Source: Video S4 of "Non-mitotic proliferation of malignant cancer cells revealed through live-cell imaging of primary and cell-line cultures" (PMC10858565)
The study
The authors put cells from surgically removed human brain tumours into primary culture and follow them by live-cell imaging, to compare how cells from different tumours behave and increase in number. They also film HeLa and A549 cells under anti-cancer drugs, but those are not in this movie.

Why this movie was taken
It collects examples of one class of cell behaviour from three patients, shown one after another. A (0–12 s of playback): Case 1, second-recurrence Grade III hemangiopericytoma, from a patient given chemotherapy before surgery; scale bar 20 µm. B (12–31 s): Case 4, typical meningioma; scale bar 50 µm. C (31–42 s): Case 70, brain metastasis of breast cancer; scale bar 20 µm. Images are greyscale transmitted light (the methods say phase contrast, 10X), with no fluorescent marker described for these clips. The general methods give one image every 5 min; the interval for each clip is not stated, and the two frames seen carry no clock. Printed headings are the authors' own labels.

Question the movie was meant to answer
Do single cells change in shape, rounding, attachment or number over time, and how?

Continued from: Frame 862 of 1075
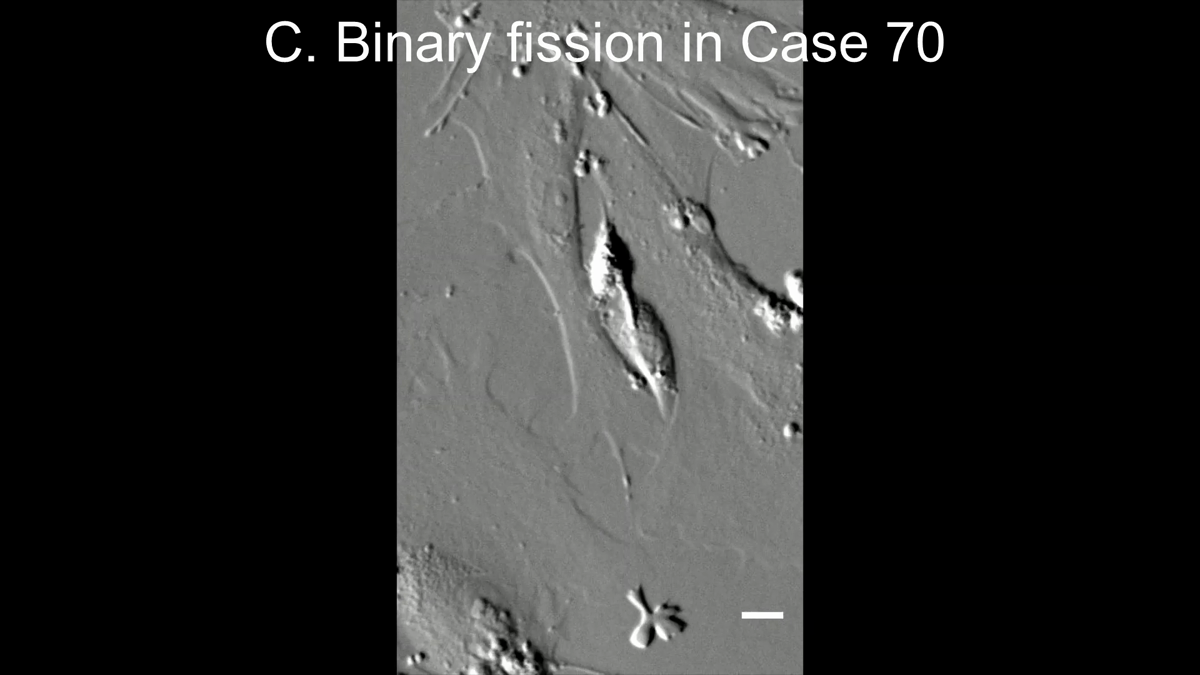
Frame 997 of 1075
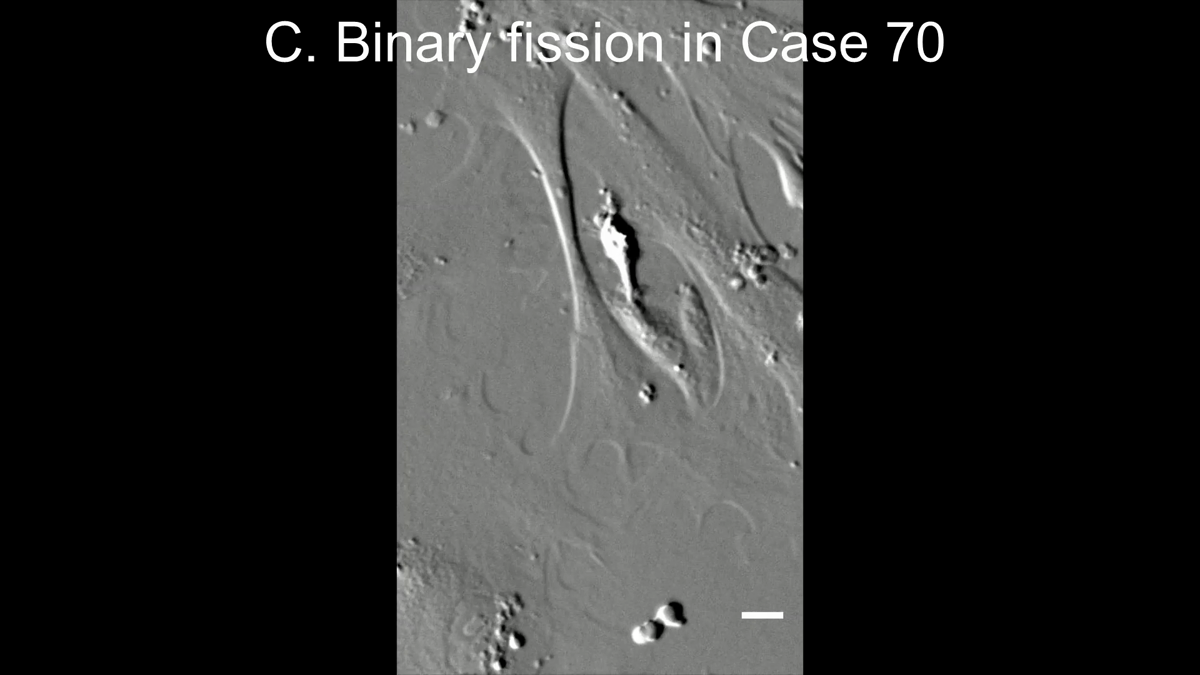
The two joined bodies of the metastasis culture are pulling apart along their long axis, but they have not visibly separated. They first merge into one rough, elongated outline without becoming a sphere. A narrow waist then appears fairly quickly and thins to a thread about 25 µm long, with the lower body anchored and the upper one drawn into a compact, spiky mass. Opposed adhesion and contraction probably stretch this link.

At the end the thread shortens into a thicker taper that still touches the lower body, so tension may have eased as the lower body flattened and respread. A granular oval now lies beside it, inside a smooth curved margin where the oval cell's lamella used to be. This is probably that cell's margin spreading out again, though another cell emerging from the overlap is possible.

The lower body is probably the original oval cell: it holds the same place, and as it flattens a round outline with a dark granule beside it reappears, like the one seen in the oval cell before. The upper body lies on the cluster's side. Two bodies already overlapped before the waist formed, so neighbours peeling apart explains this better than one cell dividing. The thread could still be a cytoplasmic bridge rather than an adhesive tether.

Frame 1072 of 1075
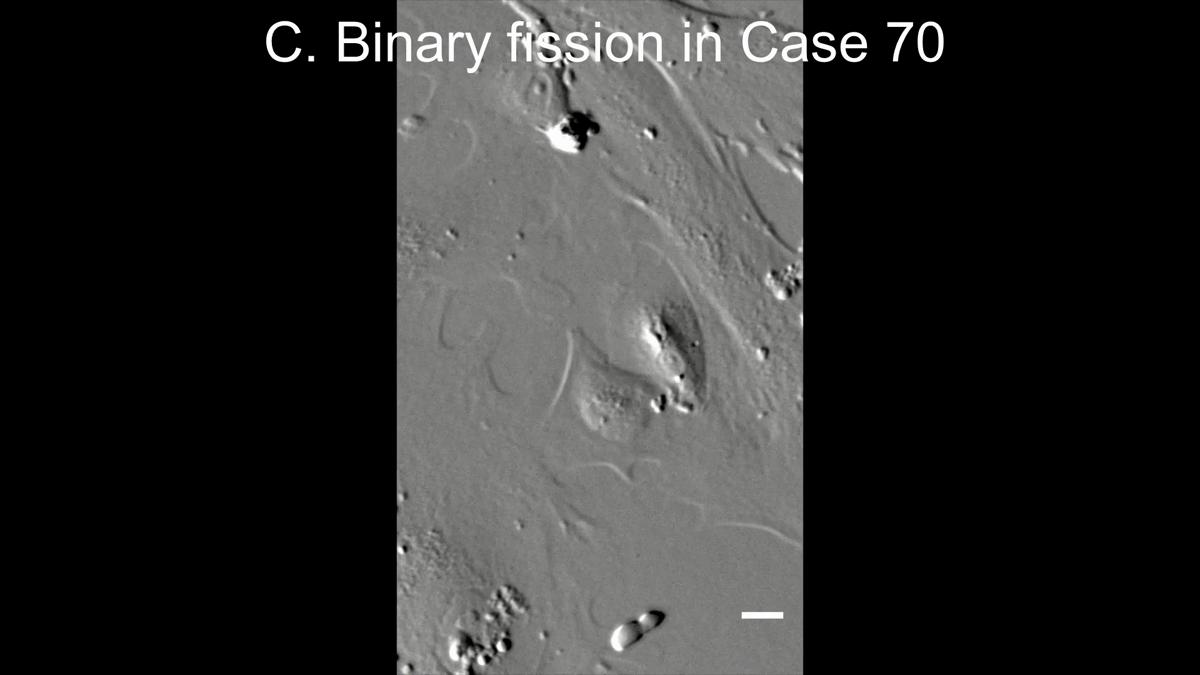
The two joined bodies of the metastasis culture have now parted completely. The upper one swells and lengthens in turn, then contracts along a fine front process tipped by a small bead. Its tapered link to the lower body breaks, and it is drawn to where the bead had been, which suggests pulling against a front anchor. It moves on as a compact, spiky mass about 20 µm across, leaving a gap of roughly 80 µm. Meanwhile, the lower body flattens around a granular centre and stays attached, still carrying the round outline and dark granule of the original oval cell. The granular oval beside it soon flattens into its lamella, as a respreading margin would.

A flat neighbour also seems to split: its long arm thins to a thread and breaks, leaving a triangular granular body below and a recoiling region above. Earlier this arm held an oval nucleus with a nucleolus above the break point. A similar outline now shows only in the upper region, so the nucleus was probably drawn up with it, and the lower piece could be an anucleate fragment. Traction-driven cytofission or two overlapping cells separating could both look like this.

The main pair did not become spherical first, so ordinary mitosis looks unlikely. Their separation gives back the two bodies that were already there when this clip began, so it is poor evidence for fission. The compact one shows no nucleus and could be a crawling cell, a fragment or a dying cell.

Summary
Cultured tumour cells change shape through a balance of adhesion, actin protrusion and contraction, which can also pull cell bodies apart. The three clips show different routes to separation. No clock is visible, so I give movie frames. They are not comparable between clips: one recorded image lasts about ten movie frames in the meningioma, about four in the metastasis and at most two in the hemangiopericytoma.

- Hemangiopericytoma (frames 4–172): A spread cell parted from its partner, stretched between two adherent ends to about 110 µm, and snapped near its rear without rounding. Both broken ends recoiled, which suggests tension.
- Meningioma (175–718): A spindle cell stretched and remodelled its tail until at least 457. It then gathered into a compact body, showed two separating dark bars typical of anaphase (about 585), and by 595 was two similar rounded daughters, each keeping an arm. By 718 they were respreading unequally, with a narrow link still between them. This is mitosis with incomplete rounding.
- Breast metastasis (727–1072): A cell hidden in a refractile cluster extended along an oval cell that was shrinking (by 862). Their combined outline formed a waist and thread by 997 and had parted by 1072, with the lower body probably the same oval cell respreading.

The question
The movie answers this partly. Shape and attachment clearly change in all three cultures. Rounding differs: it is absent before the hemangiopericytoma split (139–172), strong but incomplete in the meningioma (595), and never spherical in the main metastasis pair (862–1072).

Number is less certain. One hemangiopericytoma body became two, but the rear piece may lack a nucleus, or the two may be sisters abscising late; in other cells, sisters left joined by a bridge can be pulled apart by traction long after mitosis (PMC6702736). The meningioma gives the best evidence for two daughters (595–718), but it got there by mitosis, and completed abscission was not seen. In the metastasis the separated bodies are probably the two present at the start, so number need not have risen. A flat neighbour there also broke in two, but a nucleus is visible only in its upper part. Without a DNA label showing a nucleus in both products, "binary fission" as a distinct, non-mitotic way of multiplying is not established.

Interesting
1. The meningioma cell kept two anchored arms through division, and each daughter inherited one (595). Retraction fibres guide the spindle and daughter respreading in other cultured cells (PMC7614879), and these much thicker arms may do the same. I am fairly sure of the inheritance, but the function is a guess. Image chromatin, microtubules and adhesions, and cut one arm by laser before division.

2. The meningioma daughters recovered unequally: one spread early into its arm, while the other stayed compact until its arm let go (595–718). Retained tension may delay spreading, though unequal inheritance could also explain it. I am confident of the difference in one pair and unsure of the cause. Score many pairs, with traction microscopy and laser release of arms.

3. In the metastasis culture, a small fan-shaped body lost its tail and contracted into refractile lobes (727–862). It could be a motile cytoplasmic fragment, a small cell or a dying one; confidence is low. Label DNA and membrane, add a viability dye, and trace its origin and survival.

